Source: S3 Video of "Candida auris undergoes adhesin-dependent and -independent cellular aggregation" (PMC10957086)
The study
The authors compare C. auris grown as single cells or as multicellular clumps under different culture conditions, and examine how each form interacts with host cells.

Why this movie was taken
It is one of several co-cultures of human macrophages with differently grown yeast. Here wild-type C. auris strain UACa20 (clade III) was grown for 24 hours in the rich medium SabDex, giving a mix of clumps (aggregates) and single yeast cells, then washed and added at a multiplicity of infection given as 1:3 to macrophages derived from the THP-1 monocyte line, in CO2-independent medium. Single panel: differential interference contrast (grey) overlaid with a red fluorescence channel showing propidium iodide, which marks dead macrophages and dead yeast. Spinning disk confocal microscope; stated as one image every 3 min for 2 hours. No clock is printed, and the file's frame count does not exactly match that timing. Scale bar 15 µm.

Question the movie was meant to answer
How do macrophages interact with yeast that has been grown as aggregates, and what becomes of the yeast and the macrophages over time?

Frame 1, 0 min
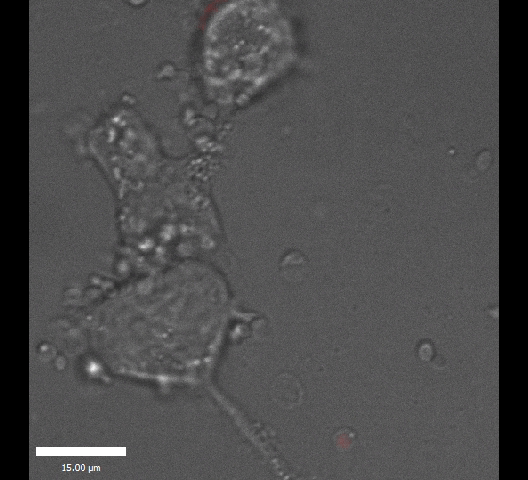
Human macrophages are meeting *Candida auris* here, and the experiment asks whether they can engulf yeast grown as a mix of clumps and single cells, and which partner dies. In general, macrophages bind fungal wall sugars such as mannans and β-glucan through surface receptors, then push actin-driven membrane around the yeast to enclose it in a phagosome that acidifies and turns degradative. A tight clump could be too large or awkward to enclose. Propidium iodide enters only cells with a leaky membrane, so it reports death.

The macrophages are adherent and mostly intact. The lowest one is broad and smooth, with a long thin process anchoring or trailing from it; a stretched, vesicle-rich neighbour adjoins it, and a rounder, granular one lies above. None has a stained nucleus. The propidium iodide arc at the edge of the upper cell is probably dead material beside or above it. Oval bodies about 3–4 µm across, the size of yeast, lie free in the medium, one next to a faint stained spot that is probably a dead yeast. Others cluster against the lower macrophage's flank, but no large clump is obvious. Some rounded bodies inside the middle cell could be yeast already swallowed or just vesicles; one frame cannot tell.

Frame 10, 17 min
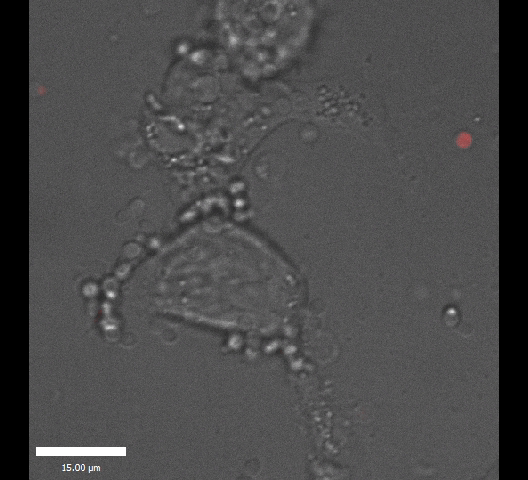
The macrophages are alive and motile, and most of the yeast beside them are attached rather than taken up. Measured against settled yeast, the lower macrophage spreads briefly, then its yeast-lined flank pulls in by about 12 µm, mostly after 4 min, while the opposite edge advances about 7 µm. That fits myosin contracting the rear and actin pushing the front. Round to oval bodies 2–3 µm wide line the retreating flank, some joined in pairs, and by 15–17 min they hang together as a short chain. They are therefore probably yeast tethered to the cell rather than membrane beads. The long process breaks into a trail of fine granules.

The middle macrophage sends out an arm past the upper cell by 7 min, with fine spikes at its tip, then flattens it while granules gather at the end. The arm contacts no obvious prey, so this is probably probing. A ringed body just over 4 µm wide sits in the notch between these two cells until 11 min; by 15 min a thin sheet fills the notch and the body lies within the cell's outline. This is the best candidate for a capture so far, though a vacuole or a body under the sheet would look the same.

A free, yeast-sized body, faintly propidium iodide-positive at 15 min, drifts about 5 µm and is strongly stained at 17 min, away from any macrophage. It probably died earlier and moved into focus. The visible macrophage bodies remain unstained.

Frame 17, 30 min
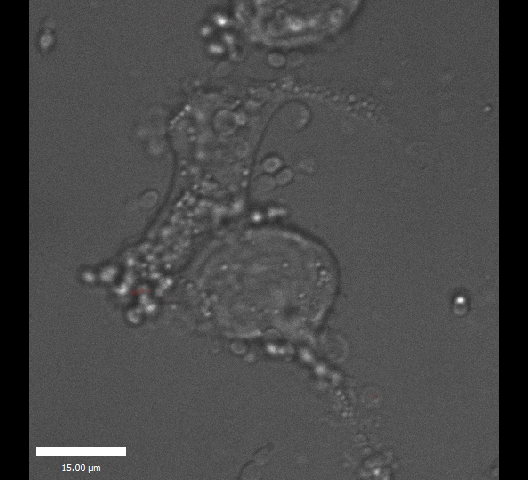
The middle macrophage has turned toward the yeast chain along its neighbour's retreating edge. Its granule-rich front streams about 15 µm along that flank, fastest after about 22 min, and by 30 min overlaps the cluster at the far end. Actin-driven spreading with granule flow would explain this; the overlap shows contact, not engulfment. Yeast formerly strung along the flank no longer stand out, so they may have been swept up, covered or swallowed.

The lower macrophage meanwhile lets go of the cluster, withdraws that end by about 8–10 µm and rounds up, still unstained. The cluster stays nearly in place and its oval cells remain joined as the macrophage leaves, so it is a small yeast aggregate. Its faint, persistent propidium iodide signal suggests a dead yeast or debris, stained before this contact. The upper macrophage separates from the middle one, carrying attached yeast.

The free yeast are growing. In a chain lying beyond the macrophages, the end cell is bare at 22 min and carries a small bud from about 26 min.

The strongly stained free body moves a further 7 µm or so between successive images and is gone by 22 min, so it probably was already dead and drifting.

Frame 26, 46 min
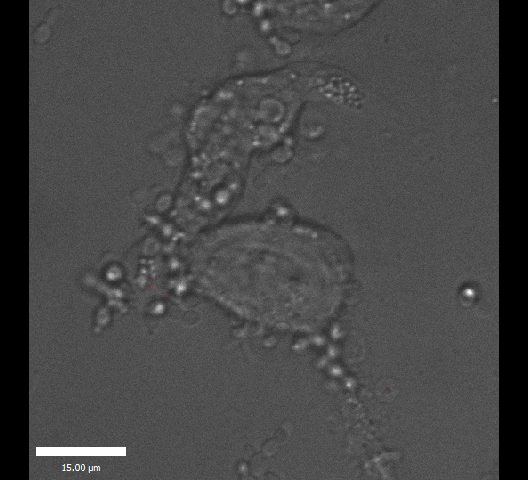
The middle macrophage now partly gives up its contact with the cluster and shifts its bulk back toward the opposite arm. Its front still covers that area until about 37 min, and a smooth membrane edge runs out to the outermost yeast, covering the inner ones. It then narrows, and by 44–46 min the thick cell body has pulled back, leaving a granule-bearing patch and several yeast outside it. A faint edge still spans the patch, so a thin sheet probably remains attached. The large ringed body moves some 7–8 µm toward the arm, whose granules pack at its blunter tip. This probably reflects reversed polarity, with myosin contraction driving contents away from the failed front.

The cluster has not been engulfed whole. Two bright bodies inside the retreating macrophage could be swallowed cells or droplets. The coarse beads along the base of the lower macrophage's tail are a chain of yeast-sized cells with side branches appearing, distinct from the much finer granules farther out, which are probably left by the retracted process.

Yeast keep budding meanwhile. In the chain beyond the macrophages the bud first seen in the previous interval is close to its mother's size by 44 min and stays attached, and a free cell near the upper macrophage gains a bud by about 37 min.

Propidium iodide stays as faint specks near the cluster, and the macrophage bodies remain unstained, so retraction here does not signal death.

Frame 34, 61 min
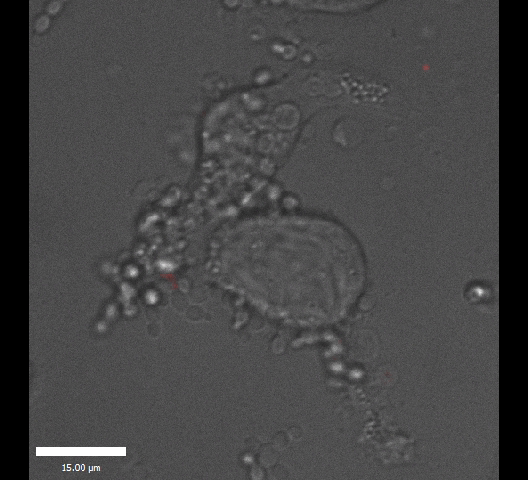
The middle macrophage reverses again and rebuilds its front against the cluster. Up to about 54 min only a narrow, granule-bearing strand links the two. From 55 min vesicles and bright bodies crowd into the strand, and by 59–61 min it is a thick lobe, roughly 10 µm across, abutting the cluster. The thin sheet left behind probably served as a retained foothold that actin and cytoplasm could refill, so the earlier retreat was not abandonment. The cluster's outer branch stays within about 1 µm of its place and outside the lobe, so the macrophage has not gathered it in and engulfment is at most partial.

The yeast are multiplying alongside. Pale oval outlines beside the cluster gain a small bud by 52 min that enlarges by 59 min, and in the chain beyond the macrophages the new daughter is full-sized by 52 min yet still joined to its mother. Growth at this pace is plausible: young cells of one *C. auris* isolate doubled in about 60 min (PMC6434143).

The granular arm thins but stays anchored at its tip. The upper macrophage withdraws about 4 µm, leaving several attached yeast behind, while the rounded lower one barely moves.

The propidium iodide streak at the lobe's edge strengthens slightly. Its irregular shape suits dead yeast or debris, and the visible macrophage bodies remain unstained.

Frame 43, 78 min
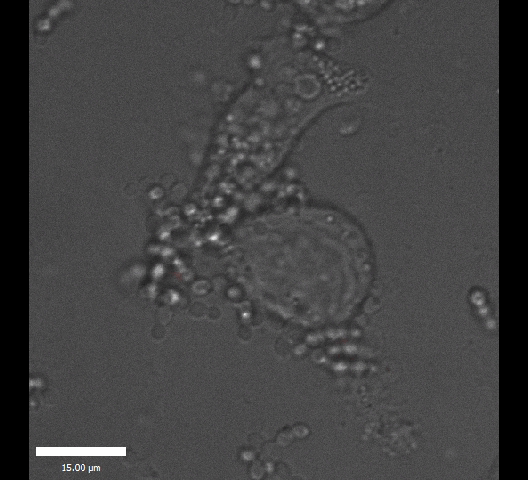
The middle macrophage loosens its grip on the cluster a second time without swallowing it. Its lobe stays broad until about 66 min, then thins to a ragged, granule-studded bridge as the arm thickens. From about 70 min the ringed body travels some 7–8 µm toward the arm, whose granules lie closer to the cell body, and by 78 min this end meets yeast beside the returning upper macrophage. The cell is probably alternating between two competing actin-rich fronts, with cytoplasm refilling whichever dominates.

The cluster's outer branch disappears between 70 and 74 min. A blurred body remains there, so it may have tipped out of the focal plane; macrophage pulling is possible, but uptake is not shown. The isolated free yeast, which had a faint partner from the start, lengthens step by step into a chain of three or four bodies. Growth fits, with tipping bringing cells into view. New cells also join the chain beyond the macrophages, and the rows at the base of the lower macrophage's tail lengthen in place, so yeast are multiplying both away from and against the macrophages.

The lower macrophage rounds further, pulling away from the cluster. The propidium iodide streak fades to a speck, perhaps through focus or bleaching, and no visible macrophage body takes up dye.

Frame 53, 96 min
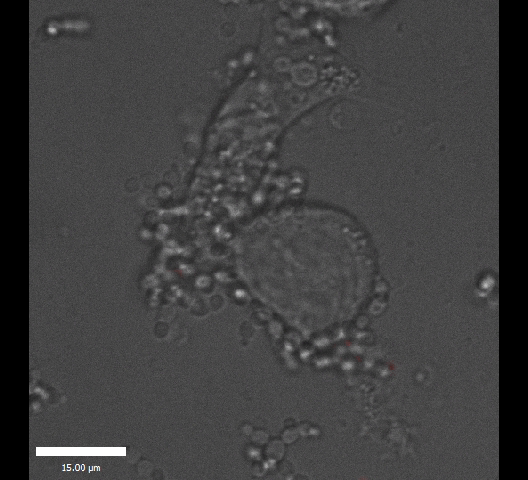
The lower macrophage is becoming edged with multiplying yeast that it does not visibly engulf. From about 83 min, oval bodies about 2–3 µm wide line its flank between the cluster and the tail, and on the opposite side one or two cells become a row of three or more. The rows at the tail thicken into a heap of separate oval outlines. These additions continue steady budding from yeast already in place, with daughters staying attached; focus and small movements along the surface may bring others into view. The chain lying free beyond the macrophages reaches about ten cells by 96 min, so contact with a macrophage is not needed for the increase. The macrophage tapers toward the heap, as if tethered there.

The middle macrophage spreads at both ends. By about 87 min a clear, thin sheet reaches some 6 µm toward the upper cell, while granules fill the end abutting the cluster again. The cluster still lies outside, so this is continued grappling.

Propidium iodide marks the heap's tip from 90 min. The spot lies where a pale, faintly stained, yeast-sized body has rested since the start, so the heap has probably extended to a yeast that was already dead. The visible macrophage bodies still exclude the dye.

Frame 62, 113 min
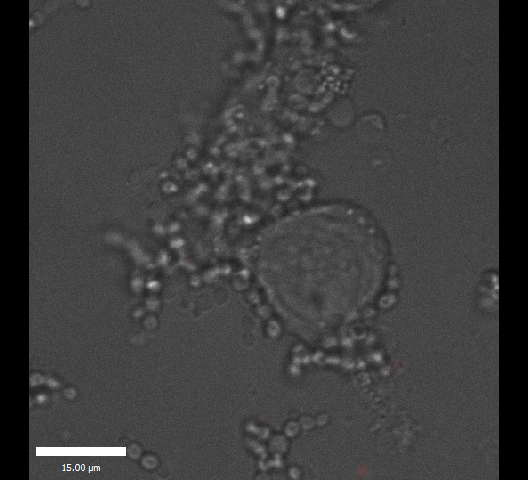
The middle macrophage becomes crowded by yeast without clearly taking the clump in. Its long smooth edges hold to about 103 min, then coarse bodies fill the region facing the cluster, and by 113 min they obscure most of the cell outline. Continued budding of attached chains supplies more yeast here, as it does in groups away from the macrophages, while the abrupt final crowding suggests that chains have also swung over the surface, the cell has drawn in beneath them, or focus has changed. Some may be inside, but a rapid wave of uptake is unlikely. Chains also thicken around the upper macrophage. Of the clear round bodies 4–5 µm wide beside the middle cell's granular end at 113 min, one has hung near this arm for most of the movie, so it is not a new bleb; the other is new and could be a bleb or a yeast out of focus.

The cluster shows a blurred arm from about 107 min, probably a grown chain standing out of the focal plane. The lower macrophage rounds further and shifts 2–3 µm away, while the heap stays put as linked chains.

Propidium iodide still marks only specks in the cluster and heap, plus a faint distant spot. No visible macrophage body stains, so any damage has not yet breached the membrane detectably.

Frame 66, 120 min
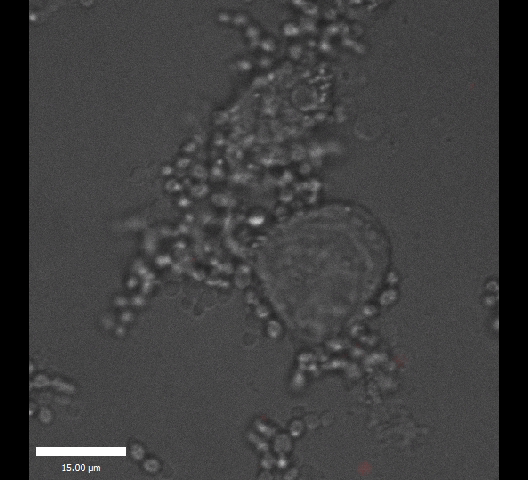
By two hours the yeast aggregate still lies mostly outside the macrophages, which remain in contact with it and exclude propidium iodide wherever their bodies can be seen. The middle macrophage's smooth flank and fine granules are recognisable again from 114 min, with coarse yeast packed around its cluster-facing end. The crowding at 113 min was therefore partly a focus effect, though hidden uptake remains possible.

The cluster's arm resolves by 120 min into linked, yeast-sized cells extending about 14 µm, and chains beside the upper macrophage also sharpen. Their sudden clarity within a few minutes reflects chains swinging or a focus shift, but their length is best explained by the budding with retained daughters seen in earlier intervals.

Where the cluster meets the lower macrophage, a curved band about 8 µm long becomes distinct at 120 min, partly surrounding a gap. It could be a membrane ruffle, an early phagocytic cup or a chain of yeast seen edge-on, but no closure is visible. The newer of the two clear round bodies at the middle macrophage's granular end disappears by 114 min, which argues against progressive blebbing. Propidium iodide still marks only scattered specks and pale dead yeast.

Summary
Macrophages try to engulf yeast by pushing actin-driven membrane around prey bound to surface receptors. Here they touched, partly covered and released *Candida auris* for two hours without visibly enclosing a clump. The lower macrophage released a small cluster by 30 min, then rounded up while yeast multiplied along its edge and tail (96 min). The middle macrophage advanced over the cluster by 30 min, withdrew by 46 min, returned by 61 min, loosened by 78 min and re-engaged by 96 min, probably alternating between two competing fronts. No visible macrophage body took up propidium iodide; only scattered specks, a few free drifting bodies and a yeast-sized body already stained at the start did.

Meanwhile the yeast grew. A bud appeared on a free chain at about 26 min, matched its mother by 44–52 min and bore a further cell by about 80 min, all still joined. That is roughly 50 min per cycle by these times, or about an hour if images are truly 3 min apart, since only 50 frames are distinct. Young cells of one isolate doubled in about 60 min (PMC6434143). Tipping, focus and settling probably explain only the abrupt appearances.

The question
The movie answers it for a few cells. Macrophages bind and probe aggregated yeast repeatedly (30, 61 and 96 min), but by 120 min chains and clumps remain largely outside and larger than before. Small-scale uptake is likely but unproven: one ringed body was surrounded by the middle macrophage at about 15 min, and this contrast cannot separate swallowed yeast from vacuoles or yeast lying above. Most yeast exclude propidium iodide. The macrophages keep intact membranes, although at 120 min yeast obscure the upper and middle ones. In the study's companion movie of SabDex-grown single cells, a macrophage takes in a free group of about five yeast within about 5 min, so small linked groups can be swallowed. That contrast fits a size or attachment limit, but with three macrophages here the movie cannot show that aggregation itself prevents uptake.

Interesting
1. Free yeast far from macrophages become linked groups: the lowest group grows from a faint chain (30 min) to about ten cells (96 min), and a cell with one faint partner becomes a chain of three or four bodies by 78 min. Daughters stay attached, as in isolates that fail to release them after budding (PMC4990711), so clumps can enlarge during the encounter and outpace uptake. Confident about growth, moderately about its consequence; track pre-stained mother cells in z-stacks with a bud-scar dye.

2. A ringed body 4–5 µm wide sits between two macrophages until 11 min, is surrounded by the middle one's sheet by 15 min, then travels with that cell to 120 min. It could be a phagosome holding a yeast, or a vacuole. Low to moderate confidence; use fluorescent yeast, an outside-only yeast stain and LysoTracker.

3. The lower macrophage rounds as yeast line its edge, yet shows no clear uptake, unlike its granular neighbour, which keeps sending out fronts. The two may differ in activation, or the rounded one may be stressed before membrane failure. Low confidence; image actin, Dectin-1 and a caspase-1 reporter in many cells, with yeast-free controls.

